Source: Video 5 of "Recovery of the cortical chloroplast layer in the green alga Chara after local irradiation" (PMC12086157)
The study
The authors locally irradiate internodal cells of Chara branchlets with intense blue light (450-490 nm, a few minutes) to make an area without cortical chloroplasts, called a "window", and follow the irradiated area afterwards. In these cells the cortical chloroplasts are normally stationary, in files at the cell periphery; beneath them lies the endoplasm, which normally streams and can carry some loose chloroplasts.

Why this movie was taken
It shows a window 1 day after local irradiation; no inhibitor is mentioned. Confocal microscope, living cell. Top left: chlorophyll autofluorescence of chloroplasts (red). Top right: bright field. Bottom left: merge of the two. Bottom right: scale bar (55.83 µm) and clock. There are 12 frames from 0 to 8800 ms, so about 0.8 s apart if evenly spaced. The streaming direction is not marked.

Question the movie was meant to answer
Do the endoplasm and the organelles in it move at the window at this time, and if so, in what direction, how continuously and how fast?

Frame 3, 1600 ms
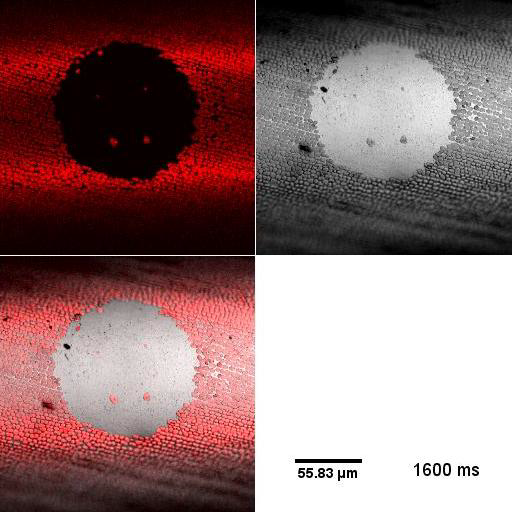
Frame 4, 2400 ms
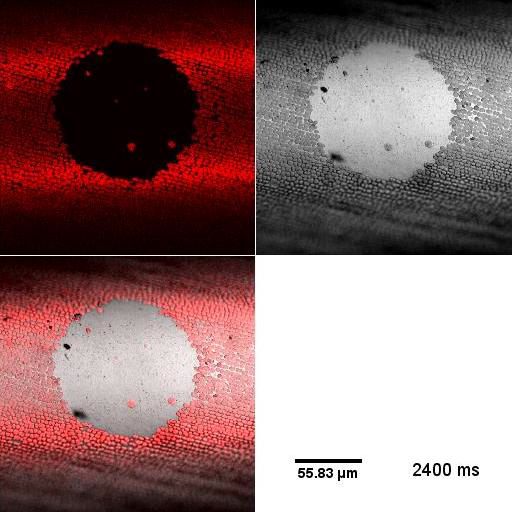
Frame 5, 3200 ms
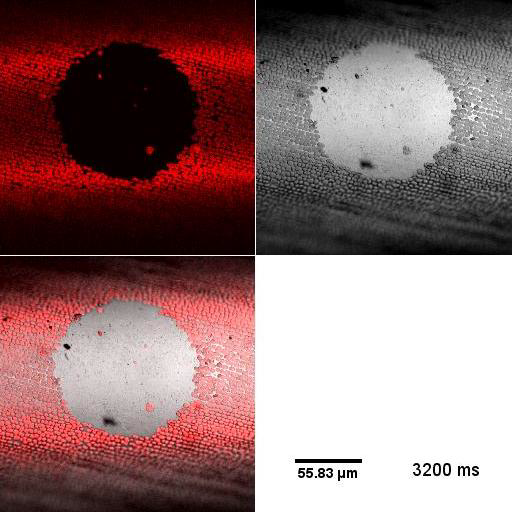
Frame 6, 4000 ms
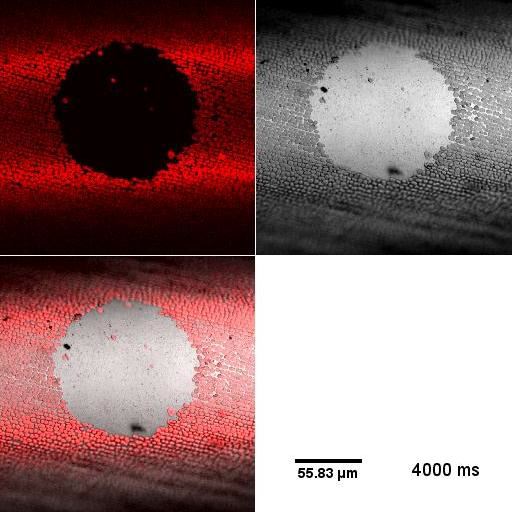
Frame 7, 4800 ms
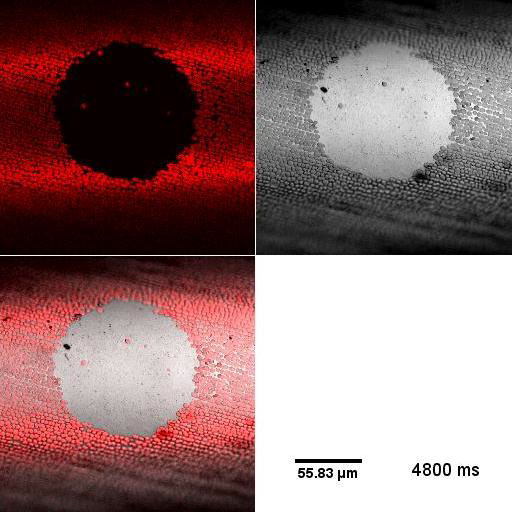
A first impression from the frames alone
Chloroplasts slow abruptly on entering the bare cortex, then regain speed before leaving it. Seen in frames: one chloroplast drops from about 37 to 20-21 µm/s on entry, then climbs to about 29 while still under bare cortex. A slower one goes from about 27 to 11 and back to about 21. The two-lobed body (about 36 to 24) and a later arrival (about 39 to 29) repeat the entry drop, and tiny particles are faster on the downstream side. Established: streaming is driven by myosin on actin bundles attached to chloroplast files. Inference: flow dragged only from the margins should be roughly symmetric, slowest near the centre. The upstream-downstream asymmetry suggests uneven, partly regrown tracks, perhaps extending from one margin, or bodies that dive on entry and sink into a faster layer. Which end of the actin bundles leads into the gap could make regrowth polar, which would be a notable result.

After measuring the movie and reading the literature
Chloroplasts brake entering bare patch, then partly recover
In one alga cell with a light-made bare patch, all four chloroplasts seen entering the patch lost about a quarter to 60% of their speed at its upstream edge, and in three of five lanes the flow regained part of it before the downstream edge, so one day after damage the flow was still uneven.

What cannot be tested comes first: the cause. This is one cell in one focal plane, with no depth stack or actin label.

What is seen is firm. Streaming in Chara is driven by myosin on actin bundles beneath the cortical chloroplasts (established). At the upstream margin of a one-day-old bare window, 4 of 4 chloroplasts slow: 27 to 11, 37 to 21, 34-38 to 23.5 and 38.5 to 29 µm/s. The drops fall in different frame pairs, so timing is not to blame. A blurred, probably deeper clump slows only gradually, by about 18%. In an intact cell, 0 of 7 automatically linked bodies show such changes (speed varies 2-4%), although that linker would lose a body dropping by more than about 40%.

Inside the window, tiny particles measured by correlation along the streamlines speed up in 3 of 5 lanes (13 to 20, 22 to 29, 21 to 28); one lane is flat and one dips mid-window. Tracked bodies A, B, C and D gain; H does not, and E is flat as far as followed. C slows again before exit, and D leaves at 29 against 37. So the regain is partial and lane-dependent.

In the one other testable window movie, one hour after irradiation, 6 of 8 tracks speed up about twofold downstream; the other two cover only upstream or middle stretches. The paper describes that stage as passive flow delivered from undisturbed regions, with bulging endoplasm.

My best reading (inference, about 55%) is that the one-day window keeps part of that state: weak, uneven drive, with endoplasm slowing and probably thickening at entry, then drawn out by the intact downstream cortex. Streamlines narrow only 10%, so depth or thickness must change. The main rival is a shift of depth. Spot-size and brightness proxies are inconclusive: spot size leans weakly towards the rival and brightness disagrees between bodies. In-focus particles showing the same gain speak against it, but slight tilt is not excluded.

Polar regrowth is not supported as the cause. The paper says bundles regrow from upstream, which most simply predicts faster flow there; the opposite is seen.

The paper partly has this. Suppl. Fig 1C draws shortened arrows on entry at two hours, without a downstream gain. For this movie it states near-control rates over the whole window, a statement the drop qualifies in this cell. My searches found no published speed map of a window; older cited work was not available.

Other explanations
1. Depth shift of bodies or of the sampled layer (about 35%; may combine with the main explanation). For: clump G, blurred and probably deeper, slows only about 18% against 40-60% for C and D; C sharpens inside the window; bundles lie closer to the plasma membrane in windows (Fig 12C); steep depth gradients are reported in Nitella. Depth proxies do not settle it: bright-field spot size correlates only weakly with speed (rho -0.54, -0.45, -0.40 for B, C, D), but the sign is consistent and favours this rival; red brightness goes both ways (B +0.83, C -0.79, D +0.20); n = 4-8 steps each. Against: tiny particles at one focal setting also gain, though bright-field focus is loose. Cell tilt: bright-field texture similar left and right (0.11-0.14 against 0.12-0.13), but red texture is higher on the right in all four rows (for example 0.056 against 0.071), so slight tilt is not excluded.

2. Polar actin regrowth as the cause of the asymmetry (about 7%). The paper says bundles regrow from the UPSTREAM border, which most simply predicts faster flow upstream; the opposite is seen, and Video 3 shows it already at 1 h.

3. Timing, drift or tracking artefact (<3%): drops are asynchronous, two channels agree, particles are independent, frame differences uniform.

4. Drag of individual bodies on the bare cortex: minor; particles share the lane speeds.

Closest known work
Nearest: PMC12086157 (source; opened). Same: slowed, passive endoplasm in windows at 1-2 h, with arrows shortening on entry. Left as new: a measured entry drop persisting at 1 day in one cell, and a partial downstream gain in one window at 1 day and one at 1 h. The paper checks-day streaming near-control over the whole window.
PMC4493373 (opened, passages): same window method; irradiation temporarily impedes streaming; no speed map in the passages read.
PMC4690613 (opened, passages): steep speed gradient with depth in Nitella cytosol, and over-illumination inhibits streaming; supports the depth rival.
Williamson et al. 1984, Williamson & Hurley 1986, Foissner & Wasteneys 2012 (cited by the source; not opened, not returned by searches) may already hold velocity data.

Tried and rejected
Clock or frame-spacing artefact: rejected (asynchronous drops). Tracking error: rejected (two channels plus particle correlation). Lateral convergence as the whole cause of the gain: rejected (about 10% narrowing). Gain in every lane: rejected (B and H lanes; E flat). Full regain before exit: rejected (C and D). Slowing well upstream of the margin: not kept (0-6 µm in a check, with one unreliable rim estimate, 54 px against about 60). Depth proxies against speed: inconclusive. Cell tilt: no strong sign, slight red-texture asymmetry remains. Video 4: unusable for streaming. Automatic detections at the dark lower margin and G's red track were ignored.

